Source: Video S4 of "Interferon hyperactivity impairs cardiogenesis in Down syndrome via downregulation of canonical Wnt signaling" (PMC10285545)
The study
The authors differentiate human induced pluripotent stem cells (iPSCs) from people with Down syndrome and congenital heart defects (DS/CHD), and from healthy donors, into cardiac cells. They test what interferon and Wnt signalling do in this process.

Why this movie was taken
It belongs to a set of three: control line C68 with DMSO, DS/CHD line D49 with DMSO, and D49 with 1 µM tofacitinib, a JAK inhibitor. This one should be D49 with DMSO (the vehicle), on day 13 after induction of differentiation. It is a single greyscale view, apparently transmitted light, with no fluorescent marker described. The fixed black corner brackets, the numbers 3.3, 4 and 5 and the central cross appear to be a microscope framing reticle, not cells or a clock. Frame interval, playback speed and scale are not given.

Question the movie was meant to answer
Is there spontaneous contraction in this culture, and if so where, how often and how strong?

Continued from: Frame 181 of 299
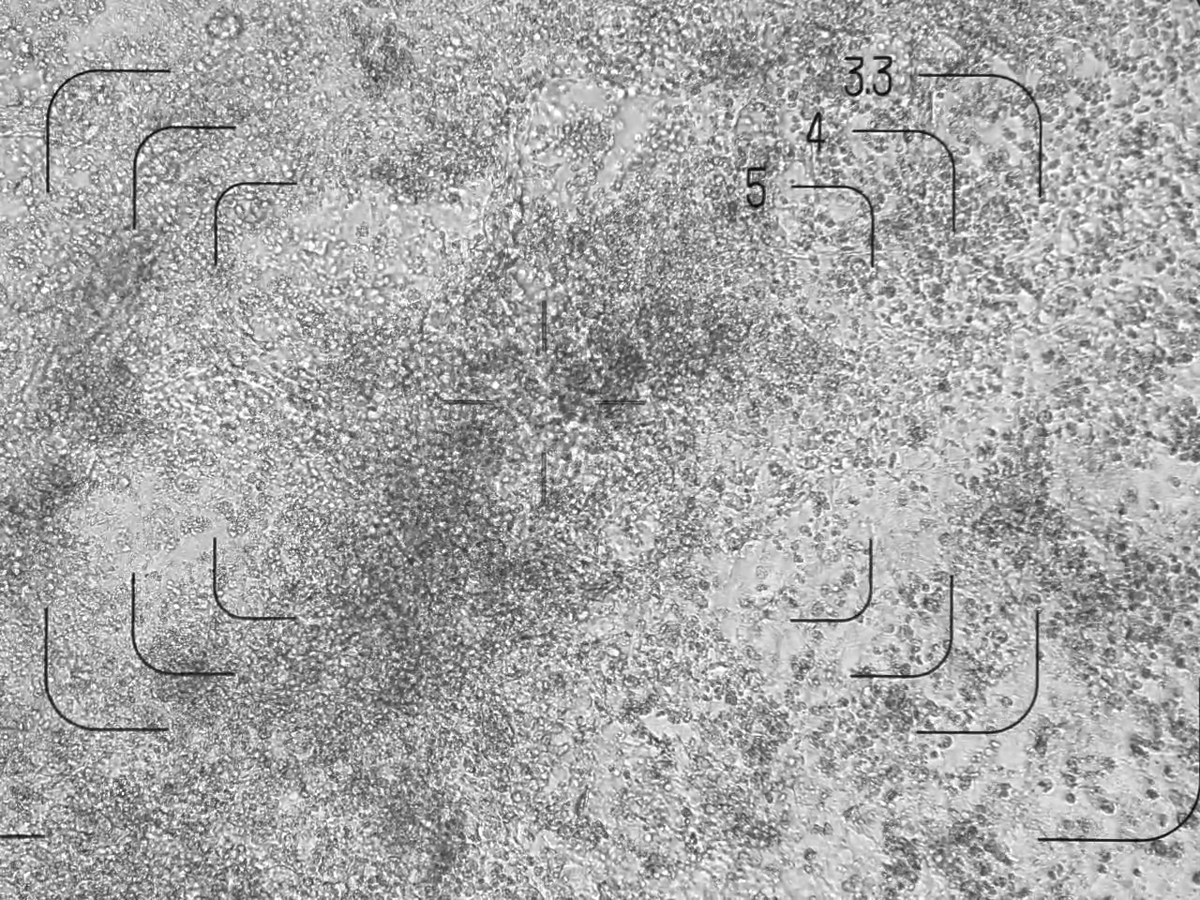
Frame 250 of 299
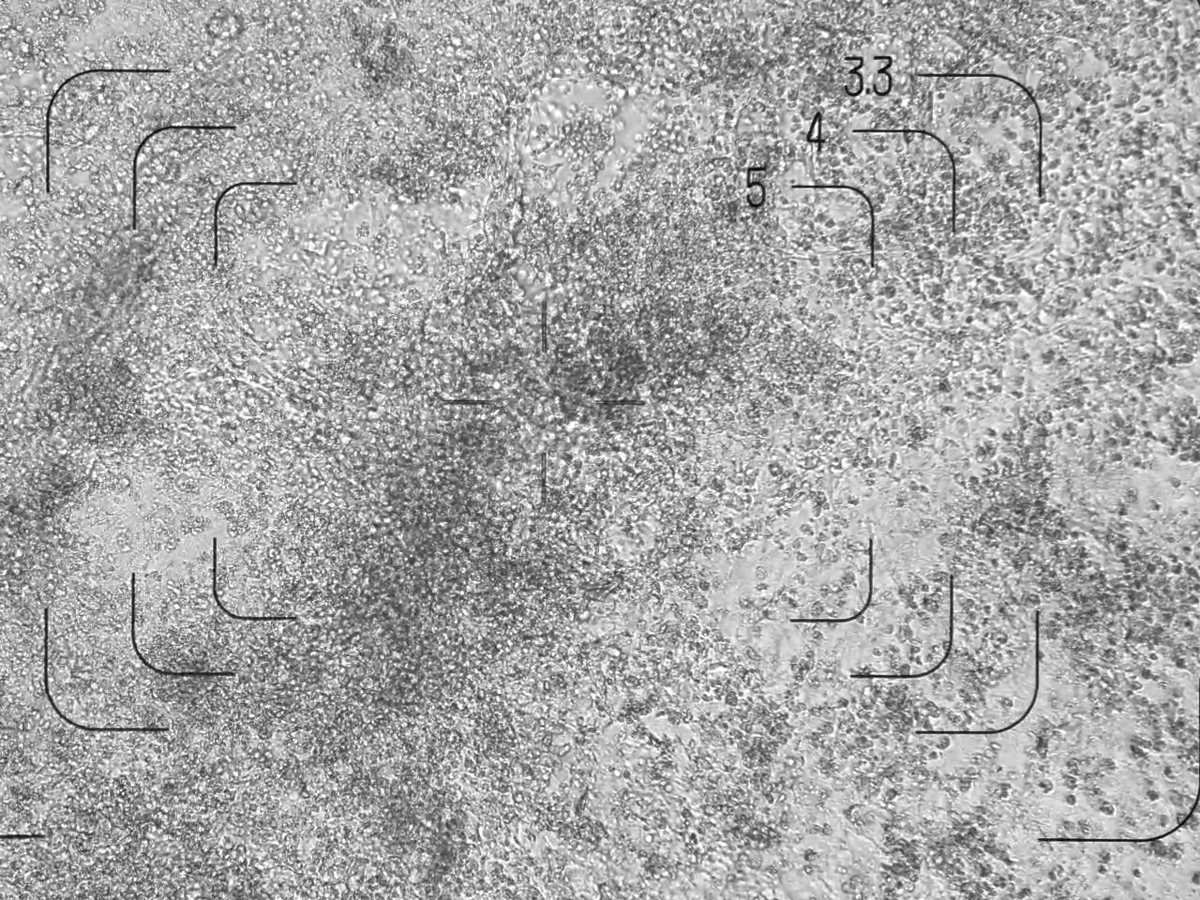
The culture beats twice more, starting at about frames 195 and 231, and at frame 250 it is midway through relaxing from the second. The beat starts so far are spaced 36 to 37 frames apart, so the pacemaker is very regular, near 50 per minute if playback is 30 frames per second. Each wave still enters from the scattered cells and crosses the central band.

At frame 250 the regions are out of step, as in earlier relaxations: the scattered cells have already swung back past rest, the band and the clump by the central cross are part-way home, and the late patch near the outer edge is still strongly displaced. Such staggered release means that some of each region's force is spent stretching its neighbours, which lowers the layer's net shortening.

Trisomic cells without JAK inhibition can thus make coupled, self-paced muscle. Whether JAK–STAT signalling holds down its amount, rate or force cannot be read from this field alone.

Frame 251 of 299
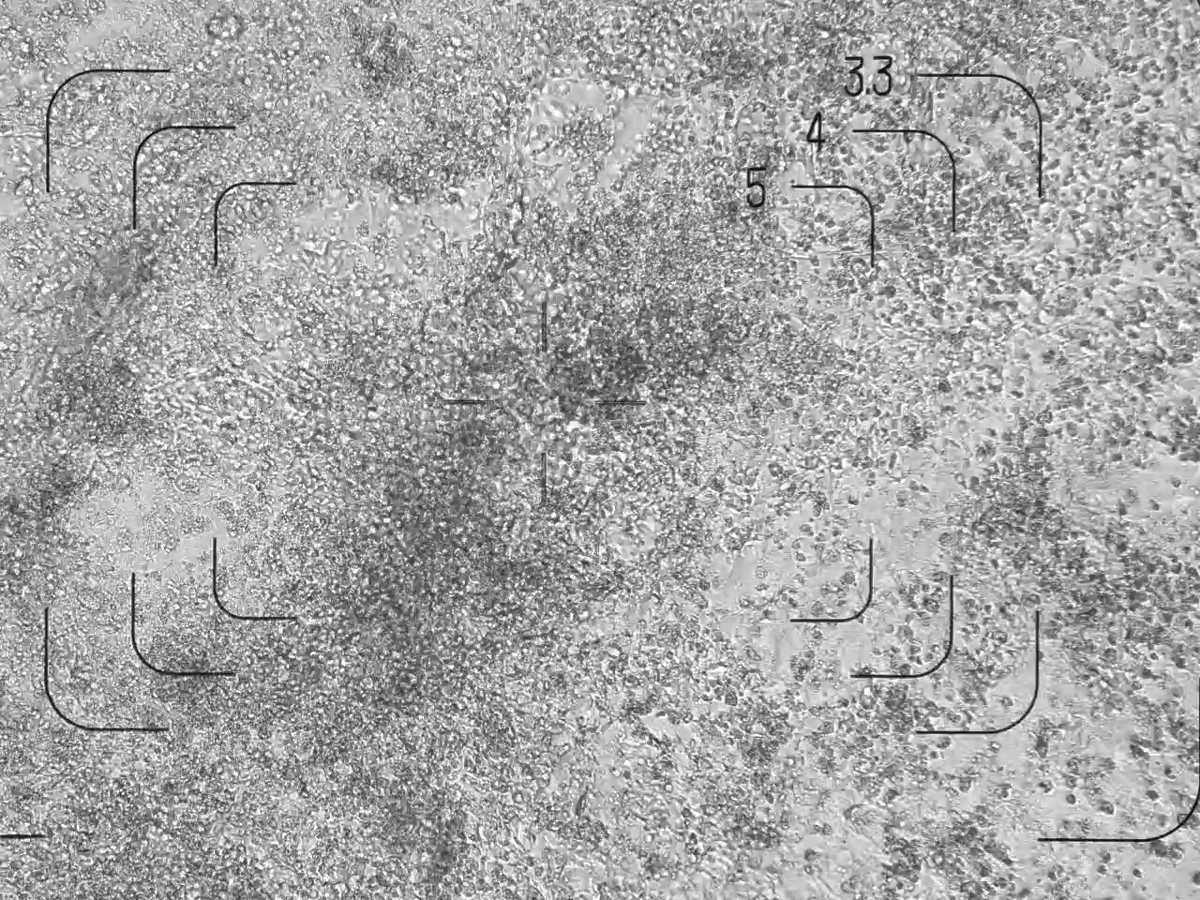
The culture is caught in the act of relaxing. In this single-frame step the central band, the clump by the central cross and the late patch near the outer edge all move back toward their resting positions, continuing the release already under way. The fine texture also refreshes across the whole field at once, which is a compression redraw; the redraw explains the change in sharpness, whereas the return of each region toward its own resting place is muscle letting go.

The refreshed image shows the same part-relaxed layout, so the small displacements are not an error carried forward by the compression. One frame covers only a small part of the release, which takes about ten frames in the band, slower than the few-frame upstroke. That asymmetry is typical of heart muscle: calcium arrives quickly through open channels but must be pumped away, and cross-bridges detach as it falls.

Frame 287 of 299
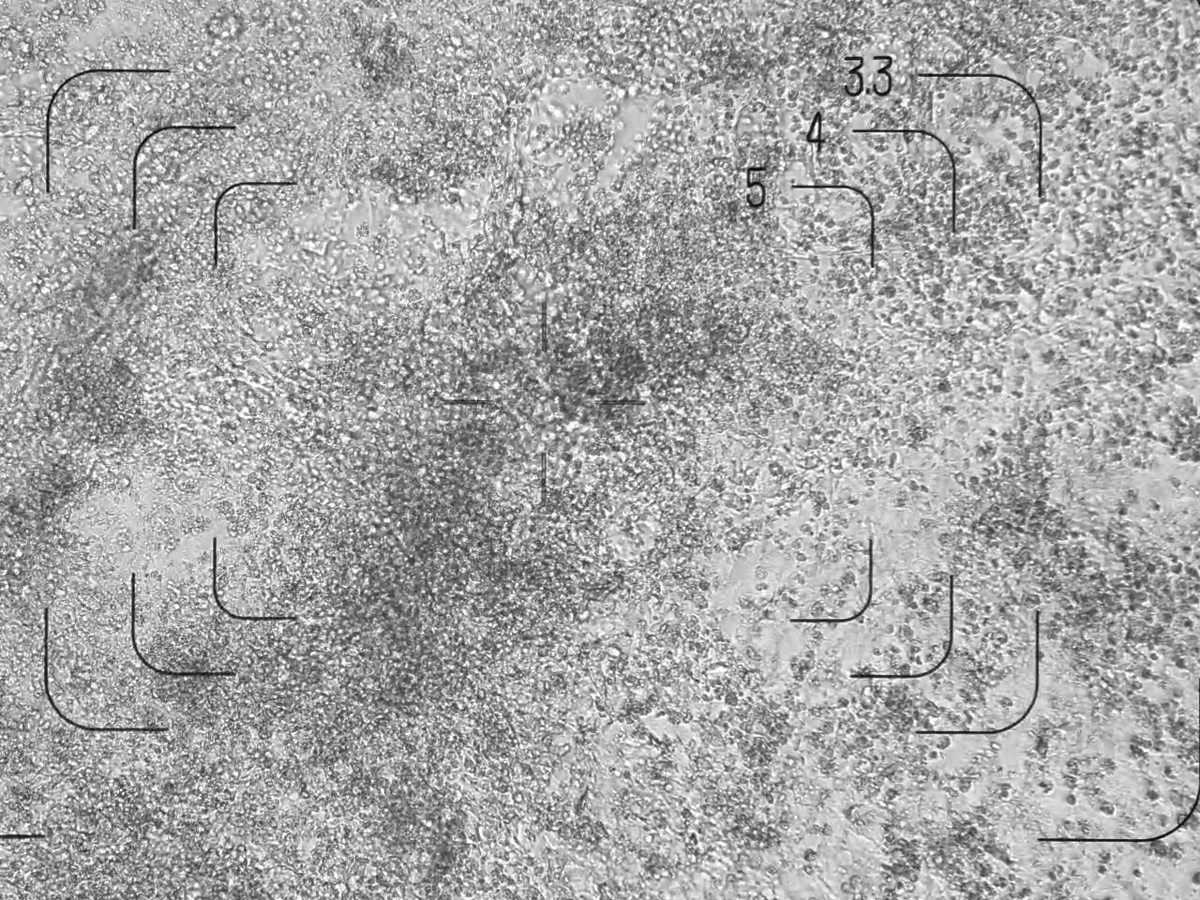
The culture finishes relaxing, rests for about ten frames, then fires its eighth contraction. The beat starts among the scattered cells at about frame 268, reaches the central band at about 270, holds, and at frame 287 is part-way through release. The timing, path and size match the earlier beats, so the rhythm has continued without a missed or extra beat.

An unbroken rhythm argues against unstable calcium release or conduction block on this time scale, both of which would make beats drop out, alternate in strength or change route. What remains modest is the mechanical output: the largest movements are still only about a fifth to a quarter of a small dark cell's width. Calcium imaging would show whether the calcium transients are themselves small, while troponin T staining would show how much of the layer is muscle. A large transient in abundant muscle would instead point to weak sarcomeres or a stiff, partly non-muscle layer.

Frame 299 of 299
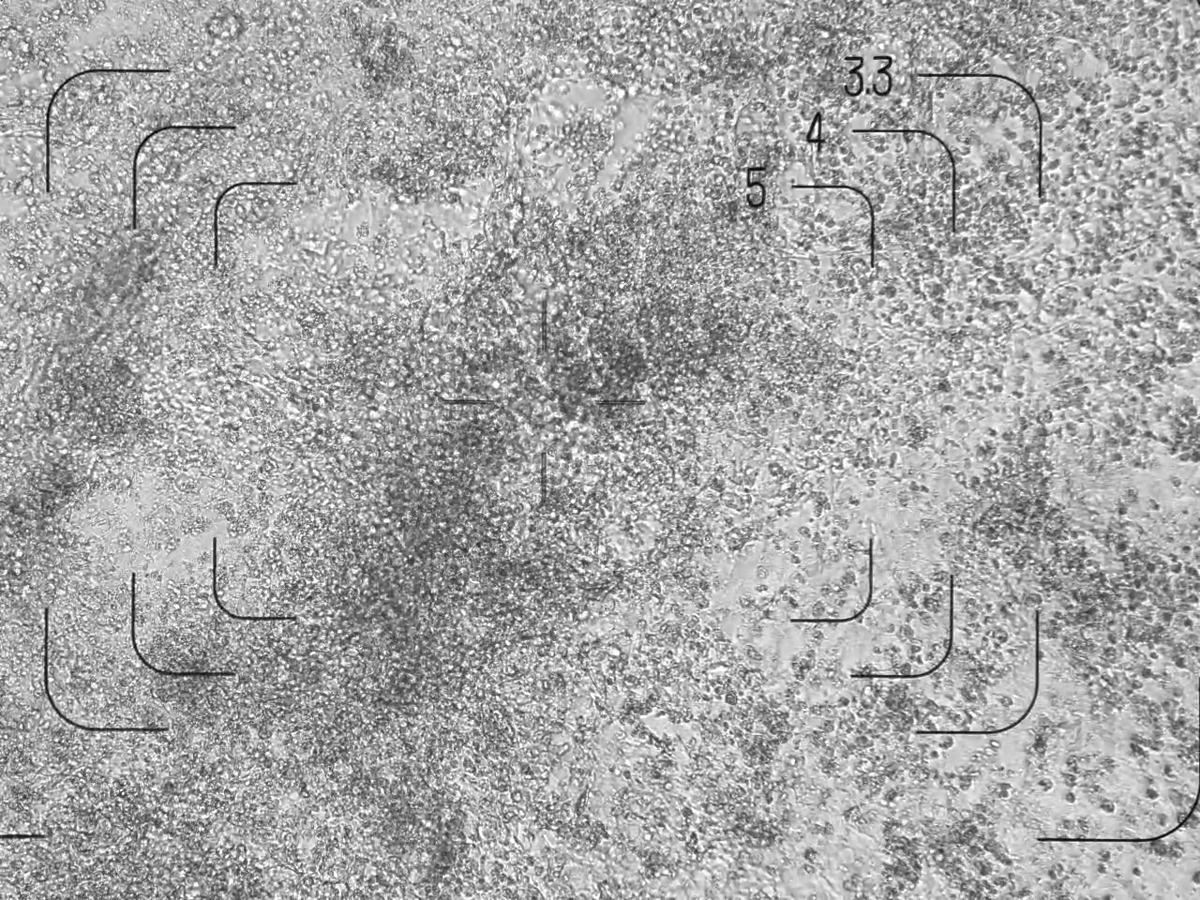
The culture ends at rest, with its eighth beat fully relaxed. Over these frames the central band, the clump by the central cross and the late outer patch return to their resting positions, and the last few frames fall in the pause before another beat would be due. So the movie's answer is that this field contracts spontaneously: eight regular beats, about 36 frames apart, each weak but spread over most of the layer except the streaked flank and its neighbourhood.

The chain from pacemaking to force is therefore working here. Some progenitors became cardiomyocytes, fire on their own, pass excitation on, and shorten together. The limits are in degree: small displacement, staggered relaxation and poorly recruited regions, which would fit a mixed layer with limited or immature muscle. Excess JAK–STAT signalling could contribute to that, but this vehicle-treated field alone cannot test it; the matched control and tofacitinib-treated cultures can.

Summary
The day-13 trisomy 21 culture beats spontaneously and regularly. Eight contractions begin among the scattered dark cells at about frames 14, 50, 86, 122, 158, 195, 231 and 268. Each sweeps across to the dense central band in two to three frames, is held for about fifteen frames, and relaxes patch by patch. The layer keeps its organisation and returns to the same resting shape every time.

This is the chain expected of coupled iPSC-cardiomyocytes: pacemaking depolarises an early region, gap junctions spread excitation, calcium drives shortening, and calcium removal lets it go. Only the movement is recorded here; the electrical and calcium steps are inferred. The movements are small, about a fifth of a small dark cell's width, but they have a fixed direction in each region, a repeatable travelling order and a stationary reticle, which compression cannot explain.

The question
Yes, there is spontaneous contraction. It covers most of the field, starting on the sparse side and reaching the central band and the clump by the central cross; the streaked flank moves late and little. Beats come every 36.2 frames on average, about 50 per minute if playback is 30 frames per second, and their strength does not fade. Shortening is weak, with local area shrinking by about two percent at most. Force is not measured.

Two companion movies, identified only by file order as control C68 with DMSO and D49 with tofacitinib, beat about every 16 and 12 frames, with peak movements roughly five to six times larger. If playback and magnification match, this D49 vehicle culture beats two to three times more slowly and much more weakly than either. That fits JAK activity limiting this line's cardiac output, but single fields cannot establish it, and tofacitinib does not isolate interferon from other cytokines.

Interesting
1. Contraction crosses the layer as a front moving roughly fifteen small-cell widths per frame, probably from a pacemaker beyond the sparse edge. Confidence is high for the order of movement and low for the pacemaker's place, because contraction order need not follow excitation order in such sheets (PMC7511828). Voltage or calcium mapping over a wider field would locate it.

2. Regions relax out of step: the scattered cells swing past rest toward the still-shortened band, and a patch near the outer edge moves most as its neighbours let go. Confidence in the pattern is high. It could reflect different twitch lengths or passive recoil; calcium imaging with local contraction maps would separate these.

3. The streaked flank follows about ten frames after the beat begins, with about a fifth of the band's movement. It may be stroma pulled passively or poorly coupled muscle. Troponin T, vimentin and connexin 43 staining, with calcium imaging, would tell.

4. One dark object among the scattered cells creeps away from a fixed neighbour by about one small-cell width over the movie, on top of the beating. At real-time playback that is too fast for crawling, so it is probably a loose cell or debris; confidence is moderate.

